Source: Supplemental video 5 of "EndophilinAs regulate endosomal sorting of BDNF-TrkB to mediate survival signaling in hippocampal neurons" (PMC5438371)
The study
The authors ask whether EndophilinAs, membrane-binding proteins with a BAR domain known from endocytosis, have a role at endosomes in cells responding to the growth factor BDNF through its receptor TrkB. They use neurons and fibroblasts from mice lacking all three EndophilinAs.

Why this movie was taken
It is the no-BDNF condition of a pair with and without BDNF. Mouse embryonic fibroblasts, described in the text as coming from EndophilinA triple knockout mice, were co-transfected with GFP-tagged EndophilinA3 (green) and RFP-tagged Rab7 (red, a late endosome marker); yellow means both colours at the same place. Controls received PBS with 0.1% albumin for 30 min instead of BDNF. Live TIRF microscopy, 100x objective, one merged panel, 22 frames. The movie legend gives 5 s between frames, but the methods give 10 s over 5 min, so timing is uncertain. No clock or scale bar is visible in the frames supplied.

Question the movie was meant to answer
Without added BDNF, how are the green and red signals distributed relative to each other, and how do they behave over time?

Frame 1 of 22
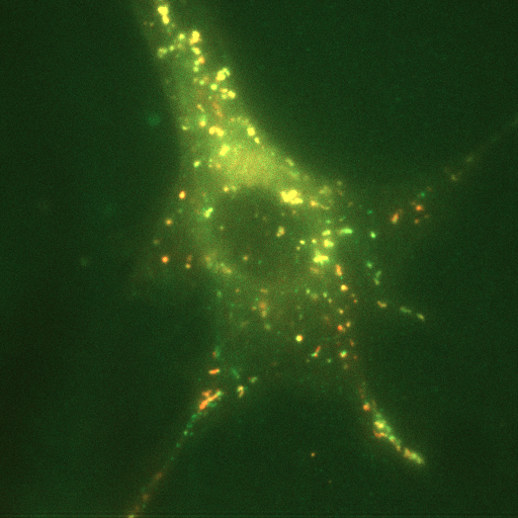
This fibroblast sorts internalised membrane through endosomes, and the experiment asks whether EndophilinA3 sits on the late ones when no BDNF has been added. Rab7, once GTP-loaded, docks on late endosomes and lysosomes and recruits the machinery for their transport and fusion. EndophilinA binds and bends membrane through its BAR domain and is best known for shaping endocytic necks and carriers at the plasma membrane. Because the cell is described as lacking its own EndophilinAs, the tagged A3 is probably the only A-type endophilin present, though expression level could still influence where it binds.

Already in this unstimulated state, about three quarters of Rab7 puncta have an EndophilinA3 punctum at the same place, notably in the clusters beside the nucleus and along the broadest process, although the brightest clusters are display-saturated and their marker ratio cannot be read. The overlap is uneven: Rab7-rich puncta with weaker EndophilinA3 lie at the cell's flanks and in the thin processes, while EndophilinA3-rich spots lie beside the nucleus and toward the edge. In the lower processes the two markers also alternate along short, elongated structures, perhaps tubules or adjacent vesicles. The haze next to the nucleus is probably cytosolic protein and out-of-focus organelles in thick cytoplasm; the visible nuclear void suggests illumination reaching beyond a strict TIRF layer. One frame cannot show whether paired signals share a membrane or travel together.

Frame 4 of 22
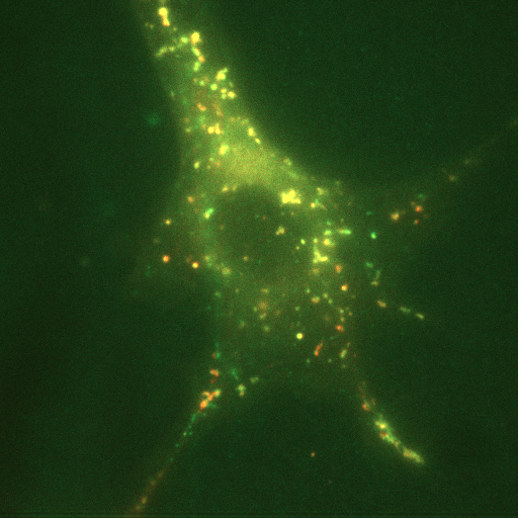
Over these three intervals, roughly 15 or 30 s, the cell keeps most of its endosomes nearly in place while a few move, so EndophilinA3 and Rab7 stay together on the clusters beside the nucleus and along the broad process. Persistent overlap makes chance crossing less likely and favours shared or tethered compartments.

At the flank, a Rab7-rich punctum holds still, then shifts toward the nucleus and dims, probably a short microtubule-based run that also takes it out of the best-illuminated layer; dynein is a candidate motor. Farther down the flank, a weak punctum gives way to one nearly twice as bright in both markers and slightly nearer the nucleus, while its faint neighbour stays where it was. Movement into better focus, or arrival of another endosome, explains this more simply than fusion of the two.

In the broad process, spots carrying both markers line up into a chain, perhaps a tubule or closely packed vesicles. While the flank punctum moves, Rab7 briefly lies ahead of EndophilinA3 and the two coincide again afterwards, as expected if EndophilinA3 is captured first and Rab7 a moment later. Some alternation of markers on moving structures could therefore be motion.

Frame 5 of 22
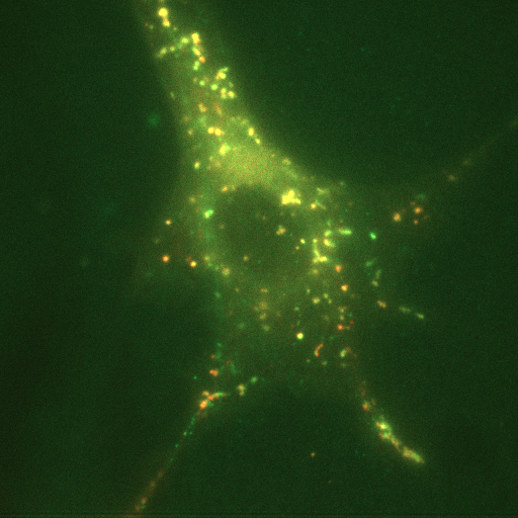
Over this single interval the unstimulated cell keeps most EndophilinA3–Rab7 compartments in place. The large cluster beside the nucleus and the branched group on its opposite side hold their shape and both markers, as expected if these endosomes are tethered or crowded.

The clearest remodelling is at the base of a thin lower process. There, a compact group carrying both markers now has a thin, EndophilinA3-rich arm reaching toward the cell body, while its Rab7-rich part stays put. This could be a tubule drawn from a late endosome, which would suit a curvature-binding BAR protein, but a separate vesicle sliding past would look the same.

In the broad process, the chain now looks more like separate beads, which favours closely packed vesicles over one continuous tubule, though a focus change could contribute. The bright EndophilinA3 spot beyond the nucleus carries about twice as much EndophilinA3 as Rab7 signal but is not free of Rab7, so it reads as a mixed compartment weighted toward EndophilinA3 rather than a distinct EndophilinA3 structure.

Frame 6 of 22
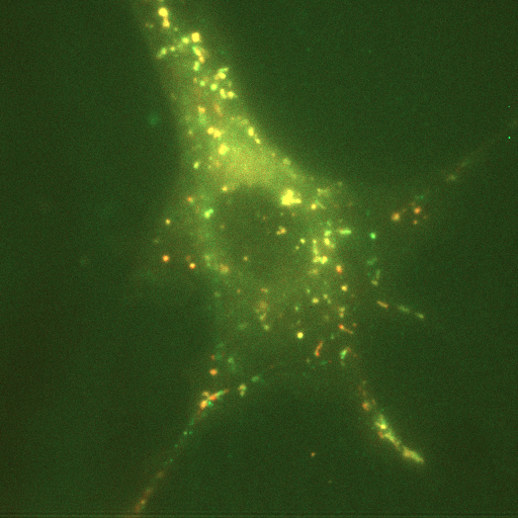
The late endosomes are changing shape more than they are travelling. Near the base of the lower process beside the cell's flank, a Rab7-rich punctum now carries a thin, straighter tail, and farther out a beaded Rab7 structure has become a short rod. Motors pulling membrane along microtubules could draw out such tubules, but rotation or movement during exposure could mimic them. The tail carries EndophilinA3 as well as stronger Rab7, in about the proportion found on many other late endosomes, so the extension shows no special EndophilinA3 enrichment.

At the base of the other thin process, the arm now contains Rab7 alternating with EndophilinA3 along its length, so the earlier picture of Rab7 staying behind no longer holds. Late-endosomal membrane may extend into the arm, or separate vesicles may be passing.

Beside the nucleus, the branched group's lower limb looks more compact and still carries both markers, while the large cluster persists. The haze brightens by a similar step in both channels, inside and outside the cell, so it is an imaging change and not EndophilinA3 release.

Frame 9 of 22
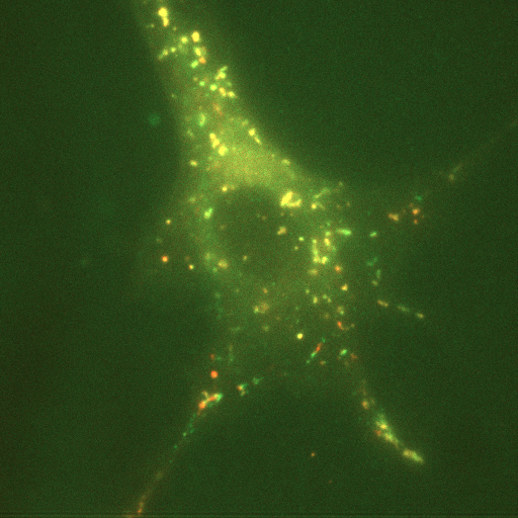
The unstimulated cell is still reshaping late endosomes locally, and EndophilinA3 now lines up with Rab7 in segments. The short Rab7 rod in the lower cell body has become a longer line, with Rab7 in the middle and EndophilinA3 toward both ends. A moving rod imaged in sequential channels should be offset in one direction, so signal at both ends fits better with separate domains on one tubule, or with EndophilinA3 vesicles lined up beside it, probably on the same microtubule.

The Rab7 tail beside the flank persists at first, then shortens into a small hook, so that extension was reversible. The arm at the base of the other thin process also shortens, and EndophilinA3 now concentrates at its cell-body end.

Beside the nucleus, the large cluster shows distinct limbs that still carry both markers, suggesting several packed or branched compartments. Its core was display-saturated and has been fading, which by itself would help reveal limbs that were already there, so this need not be opening of the cluster. EndophilinA3–Rab7 overlap persists throughout.

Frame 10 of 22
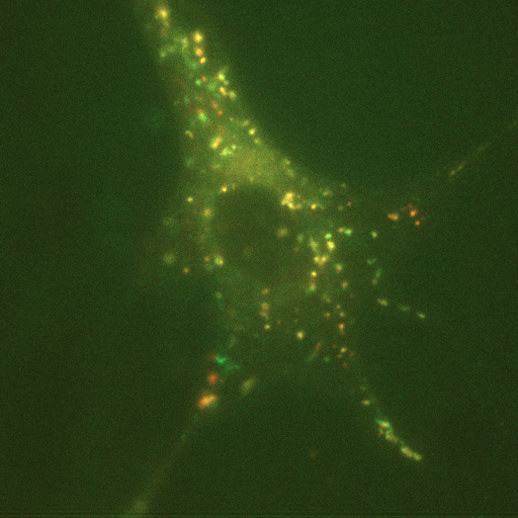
The unstimulated cell keeps EndophilinA3 and Rab7 together on its main endosome clusters, but the picture jumps here in a way that looks like a refocus or pause in acquisition. The pattern changes over this one step about as much as it did over the previous eight, and the cytoplasmic haze falls sharply. Spots at the left flank and the base of the lower-left process spread into soft discs, while others beside the nucleus sharpen. Loss of the compact Rab7-rich flank punctum and fading of the Rab7 line in the lower cell body therefore need not mean movement or disassembly.

Opposite the broad process, the branched group beside the nucleus now resolves into a string of spots carrying both markers, favouring clustered vesicles over one continuous tubule. The elongated EndophilinA3 structure next to it is replaced by a mixed spot beside an EndophilinA3-rich one, but retraction, fission or rotation cannot be told from a different focal slice.

Near the lower-left process, a branched EndophilinA3-rich structure stands out beside a Rab7-rich punctum yet stays nearly Rab7-free. Faint EndophilinA3 streaks lay there earlier, so a membrane coming into focus is more likely than new recruitment.

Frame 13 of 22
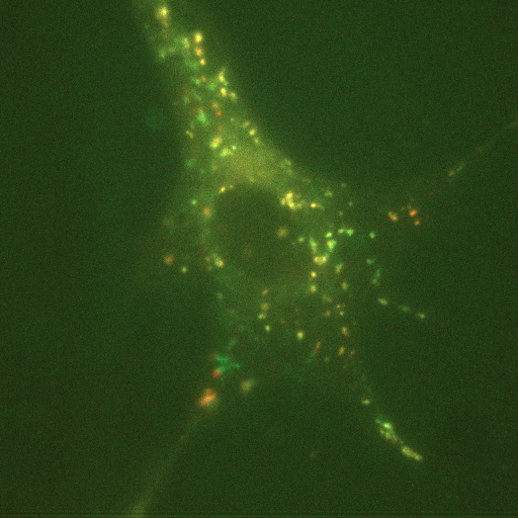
The unstimulated cell holds most EndophilinA3–Rab7 compartments in place, while near the base of the lower-left process a late endosome moves up against an EndophilinA3-rich membrane. The Rab7-rich punctum there keeps its position at first, then shifts a short way toward the cell body, and by now it abuts the branched structure. The branches stay nearly Rab7-free and have gained a limb on the side facing the punctum. Their persistence argues against a fleeting focus effect and favours a distinct tubular or clustered compartment. The approach could be a short motor-driven step or the start of tethering, but touching signals do not show fusion.

In the lower cell body, the rod keeps Rab7 along its body and EndophilinA3 at its outer end. That stable order fits separate domains or paired vesicles better than motion between channels.

At the left flank, a blurred disc has become a compact Rab7-rich spot, supporting the earlier focus explanation. The neighbouring mixed punctum gains about half again as much EndophilinA3 signal while its Rab7 signal holds steady, which RFP bleaching cannot produce. EndophilinA3 may be accumulating on this late endosome, or an EndophilinA3-bearing vesicle may have joined it.

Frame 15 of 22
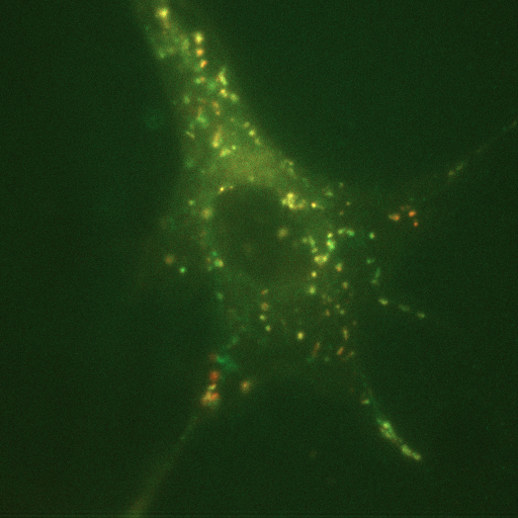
The unstimulated cell separates the late endosome and EndophilinA3-rich membrane that had met near the lower-left process. The branched structure loses the limb facing the Rab7-rich punctum and becomes more compact, while the punctum backs away slightly and keeps its own marker. This contact was therefore brief or only apparent, with no sign of fusion, though softer focus may hide thin branches.

Just outward, the compact group carrying both markers first becomes lobed, then resolves into Rab7-rich and mixed parts, with a small mixed spot toward the punctum. Fission could produce this, but so could packed endosomes spreading apart.

At the left flank, the mixed punctum keeps gaining EndophilinA3, now about double its level before the rise, while Rab7 falls modestly. The signals still coincide, so recruitment to a late endosome is possible, as is an EndophilinA3-rich vesicle beside it.

In the broad process, a mixed compartment elongates by about a quarter away from the nucleus. Its new end is Rab7-rich, again suggesting uneven domains or two adjoining vesicles. The haze drops equally in both channels, even outside the cell, so the greener overall balance is not recruitment.

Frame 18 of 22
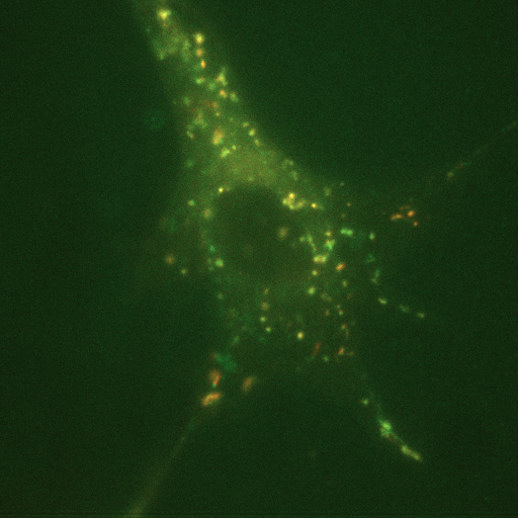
The unstimulated cell loses most of the extra EndophilinA3 on its left-flank punctum. The signal peaks, then nearly halves within one interval while Rab7 barely changes, so the enrichment was transient. EndophilinA3 could have dissociated, or an adjacent EndophilinA3-rich vesicle could have left.

In the broad process, the elongated mixed endosome becomes a broader, more compact body that still carries both markers. Late endosomes can be pulled out and relax again when motor pulling or tethering changes, though a vesicle slipping out of line would look similar.

Beside the branched perinuclear group, a mixed punctum is replaced by a short Rab7-rich rod that persists. EndophilinA3 may have left this membrane, but arrival of another late endosome is at least as likely.

Near the lower-left process, the lobed group consolidates into a mixed rod. The small mixed spot beside it stretches and moves toward the cell body, reaching the Rab7-rich punctum, with Rab7 slightly ahead and EndophilinA3 behind. That offset along its path suits one carrier moving between channel captures, though two vesicles remain possible. The main clusters keep both markers; haze rises and falls in both channels, an imaging fluctuation.

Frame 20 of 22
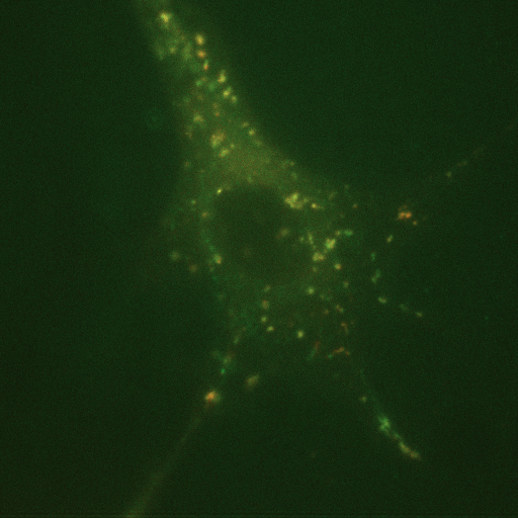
The unstimulated cell moves a mixed compartment outward at the flank beyond the nucleus, and EndophilinA3 and Rab7 appear to travel together on it. In the first interval the punctum runs outward with Rab7 ahead and EndophilinA3 behind, the offset expected from sequential channel capture of one moving membrane, probably a microtubule-based carrier, though two tethered vesicles are possible. A spot carrying both markers together now lies farther out, probably the same compartment.

Near the lower-left process, the small mixed carrier also advances toward the cell body in that first interval. It appears as an EndophilinA3-rich rod with weaker Rab7 at its leading end, and an EndophilinA3-rich spot now remains at about that place.

The second interval brings an abrupt loss of about a third of punctate signal in both channels and a jump in pattern like the earlier refocus or pause. Several differences cross it: the neighbouring Rab7-rich punctum has vanished, the mixed rod looks compact, the Rab7-rich puncta at the right flank sit closer together, a lower-body punctum has become a thin line, and the perinuclear Rab7-rich rod looks mixed again. These could be movement, merging or a new focal slice. The main clusters keep both markers.

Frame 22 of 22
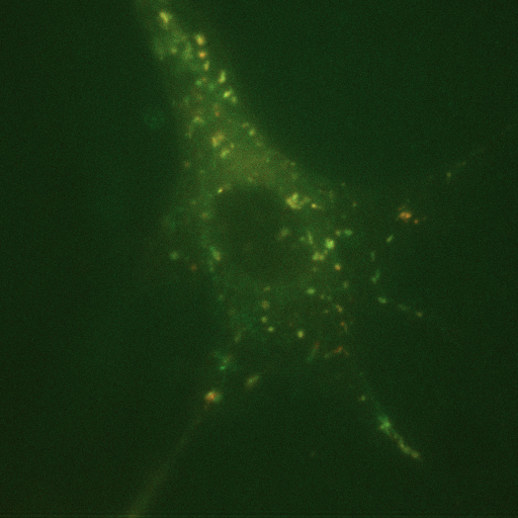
The unstimulated cell ends the sequence with EndophilinA3 and Rab7 still paired on its main endosome clusters, and these final two intervals bring only small local changes. In the broad process, a mixed spot and a fainter neighbour look like an arc, but the gap between them is not clearly filled, so no new tubule can be claimed. At the nuclear edge facing that process, the faint membrane beside a compact mixed punctum was already there and merely changes outline.

The flank compartment that had moved outward stays in its new place with both markers, so its run has paused. Near the lower-left process, the EndophilinA3-rich spot shifts slightly farther toward the cell body. In the lower-right process, the EndophilinA3-rich group and mixed rod hold position. The rod looks slightly less Rab7-rich, while the main perinuclear cluster does not; in such dim signal this is too small to read as recruitment.

Across the movie, added BDNF is not needed for EndophilinA3 to associate persistently, though incompletely, with Rab7 compartments in this cell. Overexpression may promote that association, and this movie alone cannot show whether BDNF changes it.

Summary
This fibroblast carries late endosomes marked by Rab7, which in other work recruits transport and fusion machinery. EndophilinA3, a membrane-curving BAR protein, shares many of these compartments from frame 1. The 22 frames would span 105 s at 5 s intervals or 210 s at 10 s, but the picture jumps at frames 10 and 20, probably from refocusing or pauses, so frames 1–9, 10–19 and 20–22 are best read as separate stretches.

Most shared endosomes stay nearly in place, including the perinuclear clusters and those along the broad process, probably because they are tethered or crowded. A minority remodel. Near frame 6 (25 or 50 s), thin extensions appear, and by frame 9 (40 or 80 s) two have shortened. Around frames 13–15, a Rab7-rich punctum abuts an EndophilinA3-rich structure, then separates without visible fusion. Over frames 12–18 a left-flank late endosome gains and loses EndophilinA3. In frames 18–19 a flank compartment moves outward with both markers and a smaller one moves toward the cell body. Both signals fade gradually and drop abruptly at frames 10 and 20, while the main clusters stay paired.

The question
Without added BDNF, EndophilinA3 and Rab7 overlap substantially but incompletely. About 70–80% of Rab7 puncta have an EndophilinA3 punctum at the same place from first to last frame, against 2–4% when one channel is displaced. The marker ratio varies widely: flank puncta are Rab7-rich, and a branched structure near the lower-left process is almost free of Rab7, so channel bleed-through cannot explain all the overlap. Autofluorescent organelles could add some matched signal. Most structures move little; some extend, shorten or regroup, and moving ones keep both markers, with Rab7 slightly ahead of EndophilinA3, as sequential capture would give.

The movie answers the descriptive question clearly for distribution, but partly for behaviour, because changes across frames 9–10 and 19–20 cannot be timed or traced reliably. One overexpressing cell cannot establish a BDNF effect: the paired BDNF movie shows similar overlap, about 70% of Rab7 puncta, in other cells. Overlap at light-microscope resolution does not prove a shared membrane.

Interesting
1. A left-flank Rab7 punctum doubles its EndophilinA3 signal (frames 11–16), then loses about half within one interval (17–18), while Rab7 changes much less. This could be transient recruitment, or an EndophilinA3-rich vesicle docking and leaving. Confidence is moderate for the change, low for the cause. Faster simultaneous two-colour imaging with a BAR mutant would test it.

2. A branched EndophilinA3-rich, nearly Rab7-free structure stands out near the lower-left process by frame 10 and persists through frame 19. It could be recycling, early endosomal, surface-connected or autophagy-related membrane; in other cells endophilin-A proteins also act in autophagosome formation (PMC12457278). Confidence is moderate that it is distinct, low on identity. Rab5, Rab11 or LC3 labelling, a surface-membrane dye and correlative electron microscopy would help.

3. Some elongated late endosomes carry the markers in segments, as in the lower-body rod with Rab7 along it and EndophilinA3 at its ends or outer end (frames 9–13). This could mean curvature-based domains or aligned vesicles. Right-flank puncta likewise carry only about half as much EndophilinA3 as Rab7 signal, so late endosomes may differ by region. Confidence is moderate for the patterns, low for their meaning. Simultaneous super-resolution, LysoTracker and endogenous tagging across many cells would test them.

